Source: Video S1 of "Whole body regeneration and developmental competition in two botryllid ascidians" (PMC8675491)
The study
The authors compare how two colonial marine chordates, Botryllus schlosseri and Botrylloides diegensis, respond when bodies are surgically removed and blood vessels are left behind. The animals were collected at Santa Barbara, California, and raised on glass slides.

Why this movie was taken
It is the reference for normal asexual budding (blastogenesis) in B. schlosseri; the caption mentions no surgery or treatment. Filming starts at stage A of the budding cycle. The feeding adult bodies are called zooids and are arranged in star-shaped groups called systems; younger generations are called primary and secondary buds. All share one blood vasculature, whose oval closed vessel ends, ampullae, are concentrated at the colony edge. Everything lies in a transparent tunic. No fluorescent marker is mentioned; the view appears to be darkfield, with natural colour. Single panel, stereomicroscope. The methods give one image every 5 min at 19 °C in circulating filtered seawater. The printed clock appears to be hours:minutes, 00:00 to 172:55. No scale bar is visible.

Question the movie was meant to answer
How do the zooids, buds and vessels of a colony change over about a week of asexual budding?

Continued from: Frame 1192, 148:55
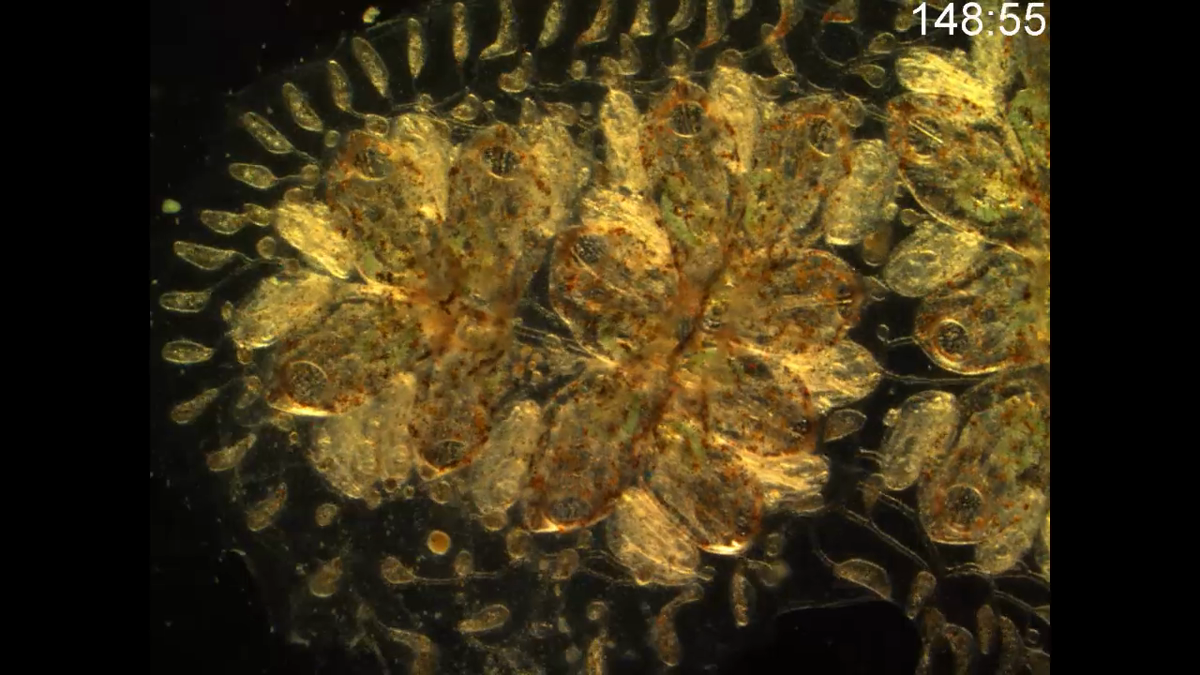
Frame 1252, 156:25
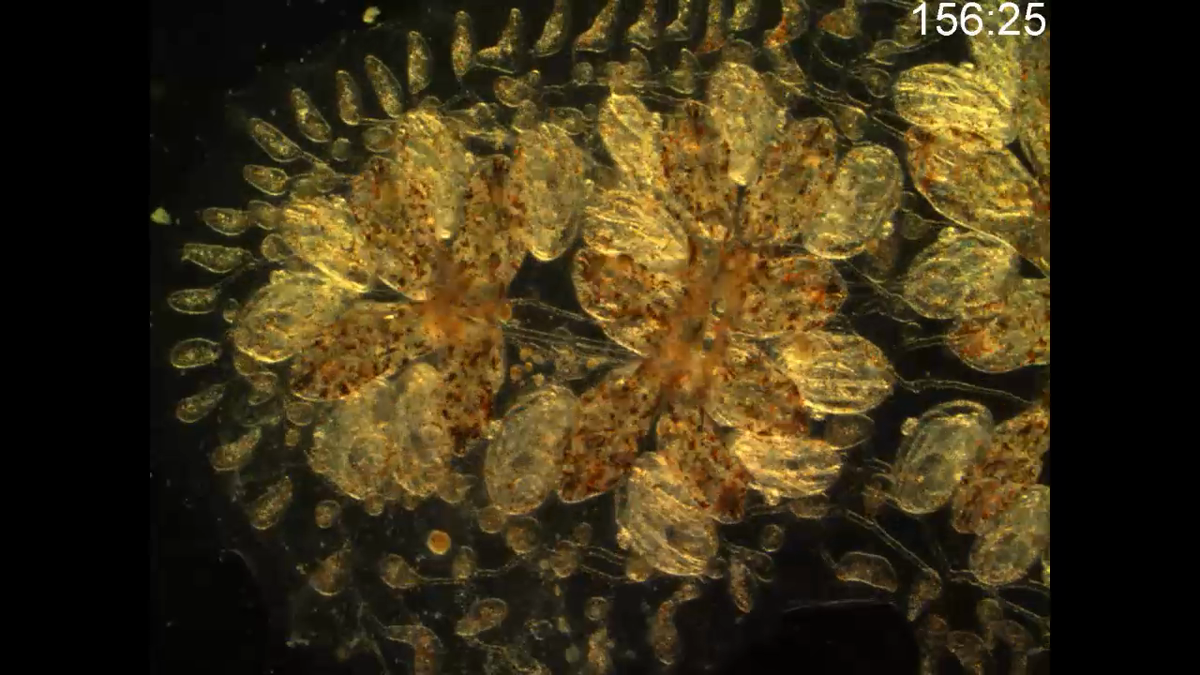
The adult generation has begun takeover: its zooids close their siphons and shrink together while the primary buds swell. At 152:40 the outer system's adults contract sharply, but they refill and reopen their siphons by 153:00, so that was still an ordinary brief closure. One outer adult loses its siphon by 154:30. Then, between 154:30 and 154:55, siphons close in all three systems, with a few compact adults finishing by about 155:40, and most do not reopen. By 156:25 the adults are narrow, blunt and densely speckled, their pigment crowded into a smaller wall and their bodies drawn toward the system centres.

Siphon closure followed by general shrinkage is the recognised opening of takeover in this species (PMC4006837). So fast a change is probably muscular contraction and loss of water from the pharynx, ahead of the slower cell death and phagocytic clearance. Closure within about half an hour across systems linked only by vessels and tunic suggests a shared signal, perhaps carried in the blood.

Buds broaden into the freed space and show lengthwise folds, but no open siphons yet. Vessels between systems remain, while many marginal ampullae draw slightly inward, perhaps as blood is redistributed.

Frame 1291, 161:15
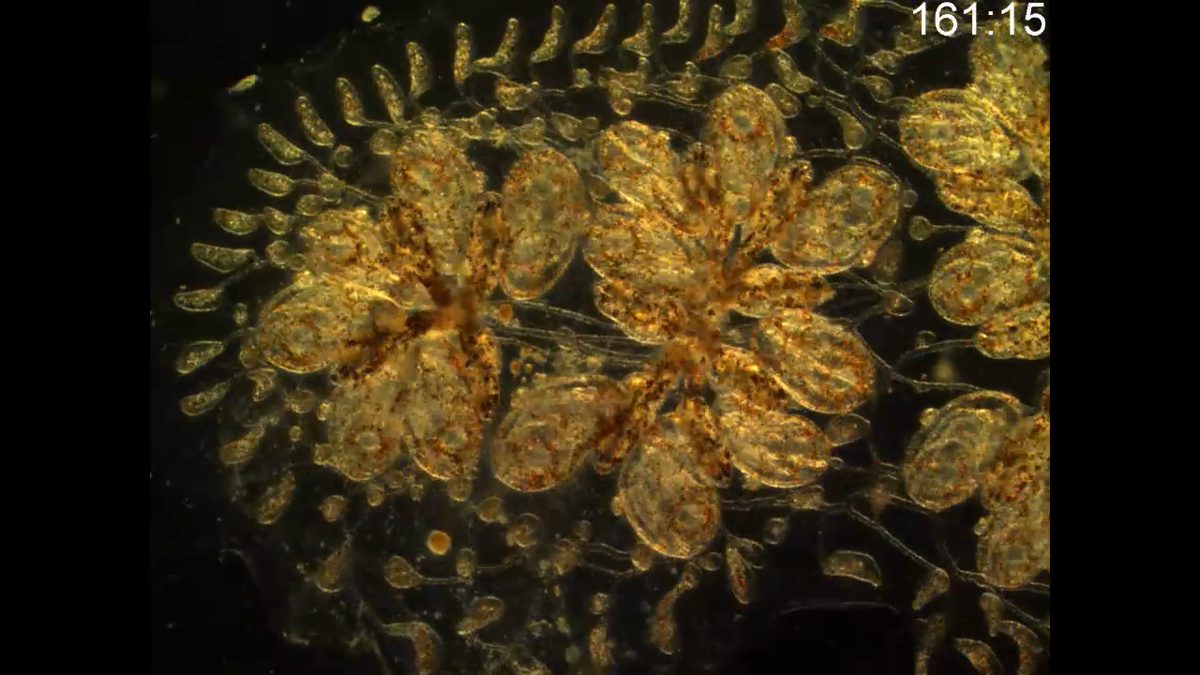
Takeover is now clear: the adults fail to recover and collapse into narrow, densely pigmented strips drawn into the system centres. Some still pulse, such as one in the middle system that narrows by 157:10, partly refills by 158:40, then narrows again, so contraction probably helps expel water and compact the bodies. In this species, apoptosis and phagocytic clearance accompany this collapse, but neither is resolved here.

The primary buds become the dominant bodies. They round out, many lose their lengthwise folds, and rimmed discs with darker centres sharpen at their outer ends, notably from 158:40 onward. These are probably oral siphons opening as the pharynx inflates, although water flow is not shown. Pigment flecks also spread across the formerly pale buds; pigment cells may be arriving through the shared blood, or cells already present may be spreading or becoming visible. The small secondary buds stay fixed to their flanks, ready to become the next primary buds.

As adults shrink, the buds are pulled inward, exposing stalked vessel ends. Marginal ampullae beside the outer system also draw a little farther inward, so the collapse probably tugs on the tunic and vessels. Connecting vessels persist, so regression spares the vasculature.

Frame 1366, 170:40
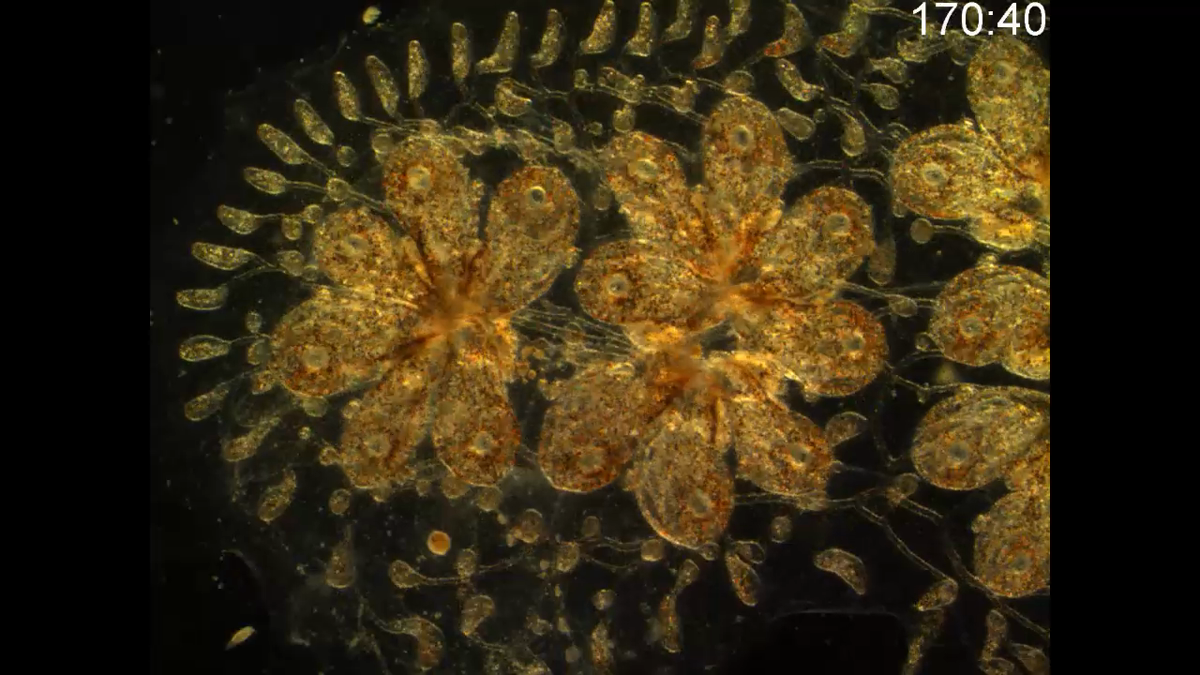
The generation handover is nearly complete: the primary buds have become the new zooids, while the old adults shrink to remnants at the system centres. In the middle system, an adult strip between two buds shortens steadily from 161:15, is a stub by about 166:10, and can hardly be distinguished by 169:10. Its neighbours close over the space. The dark strips give way to diffuse, tinted central material, consistent with the phagocytic clearance known in this species, though some remnants are probably just covered.

The new zooids become teardrop-shaped as their inner ends converge, probably aligning their outflows on shared cloacal spaces. Oral siphons sharpen into rimmed rings; one in the outer system shows a dark opening by 167:40, so feeding may be starting. The middle zooids gather around two centres with a gap between. The compact system lags, with brighter adult remnants and folded buds.

Vessels and ampullae persist, linking both generations. The similar central remnants here strengthen my reading of the bright masses seen at the start.

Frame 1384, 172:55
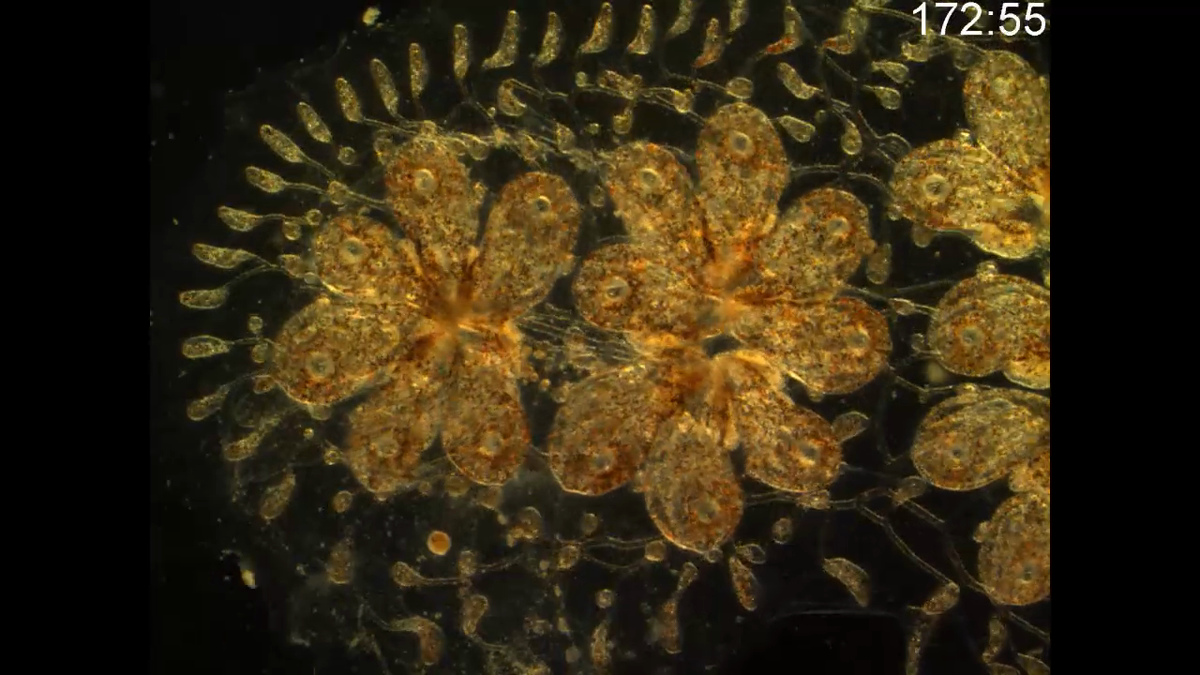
The new generation is settling into place, with little change over these two hours. Lower zooids of the outer and middle systems slide sideways toward the compact system, while upper ones draw slightly inward and the marginal ampullae stay put. The bodies are therefore probably still rearranging around their centres, not simply swelling. Siphon rims remain distinct. One in the outer system blurs near 171:25 and reopens by 171:50, suggesting a brief muscular closure, though feeding itself is not shown. A dark gap persists between the middle system's two centres, possibly a forming cloacal space. The compact system still lags, with folded bodies and bright adult remnants, so clearance is unfinished when filming ends.

Over the week, adults grew and fed for about six days, three regressed early, and the rest closed their siphons together near 155 h as primary buds took over within a day. Vessels and ampullae outlast the adults, and probably carry supplies and debris between generations. Small pale knobs, probably the former secondary buds, now sit on the flanks of several new zooids, as primary buds did on the adults at the start.

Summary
A *Botryllus* colony replaces its bodies generation by generation while one shared vasculature persists. At 00:00 the colony's adults are compact and recently established, and a few already carry small pale primary buds. By 60:40 the adults have enlarged, with open siphons and thinly spread pigment, in three rosettes. Three adults regress early, narrowing from about 14, 22 and 58 h.

The primary buds become prominent between about 78 and 93 h and keep growing while the adult siphons stay open (122:35). Tiny knobs on the buds, probably secondary buds, show from about 118 h. Meanwhile the systems move apart unevenly, still joined by vessels.

At about 154:55 siphons close in all three systems. Adults are narrow by 156:25 and dense strips by 161:15. In this species apoptosis and phagocytic clearance follow, though neither is resolved here. Buds round out and form distinct siphons by about 167:40. At 172:55 the colony again consists of compact, densely speckled zooids, with adult remnants still clearing at the centres.

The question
The movie answers the question largely. It clearly shows one handover: adults enlarge (00:00 to 60:40), primary buds grow on their flanks (122:35), adults collapse together (156:25) and buds become the new zooids (172:55). Some primary buds can be followed through the whole movie, and some probable secondary buds from about 118 h. The vessels also persist, with connections exposed between systems at 156:25 and 172:55, while ampullae shift and change shape.

It does not resolve heartbeat, the direction of blood flow, cell death or organs inside the buds. Open siphons suggest feeding but do not prove it. The compact system drifts partly out of view, so colony totals cannot be followed. This is one untreated colony, so variation between colonies is unknown.

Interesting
1. Three adults regress days before takeover, all from the originally large system, and neighbours remain plump. Local damage, crowding or weak blood supply might trigger this; the events are convincing, the cause is a guess. Apoptosis labelling and blood-flow imaging, repeated across colonies, could test it.

2. A primary bud outlives its parent. The knob on the flank of the third lost adult is visible at 00:00, keeps growing as that adult regresses (60 to 90 h) and becomes a new zooid of the outer system. A knob on the first lost adult instead fades with it by about 55 h. Perhaps an older bud can live on the shared vessels and a younger one cannot; two cases cannot show this. The outer system has about four adults and six buds at 122:35 and six new zooids at 172:55; the middle has seven, eight and eight. An orphaned bud accounts for part of the excess without requiring extra budding. Removing single adults at different ages, leaving the bud, could test it.

3. Adults contract and reopen many times during the week, most often on days 3 to 5 in this sampling, and in this species siphon movements peak at mid-cycle and vanish at takeover (PMC9720745). The final closure differs: it spans all three systems within about half an hour, yet the compact system finishes clearance later. A shared signal may set the start and local conditions the pace. The timing is clear, the mechanism speculative. Cutting vessels between systems and faster imaging could separate these possibilities.

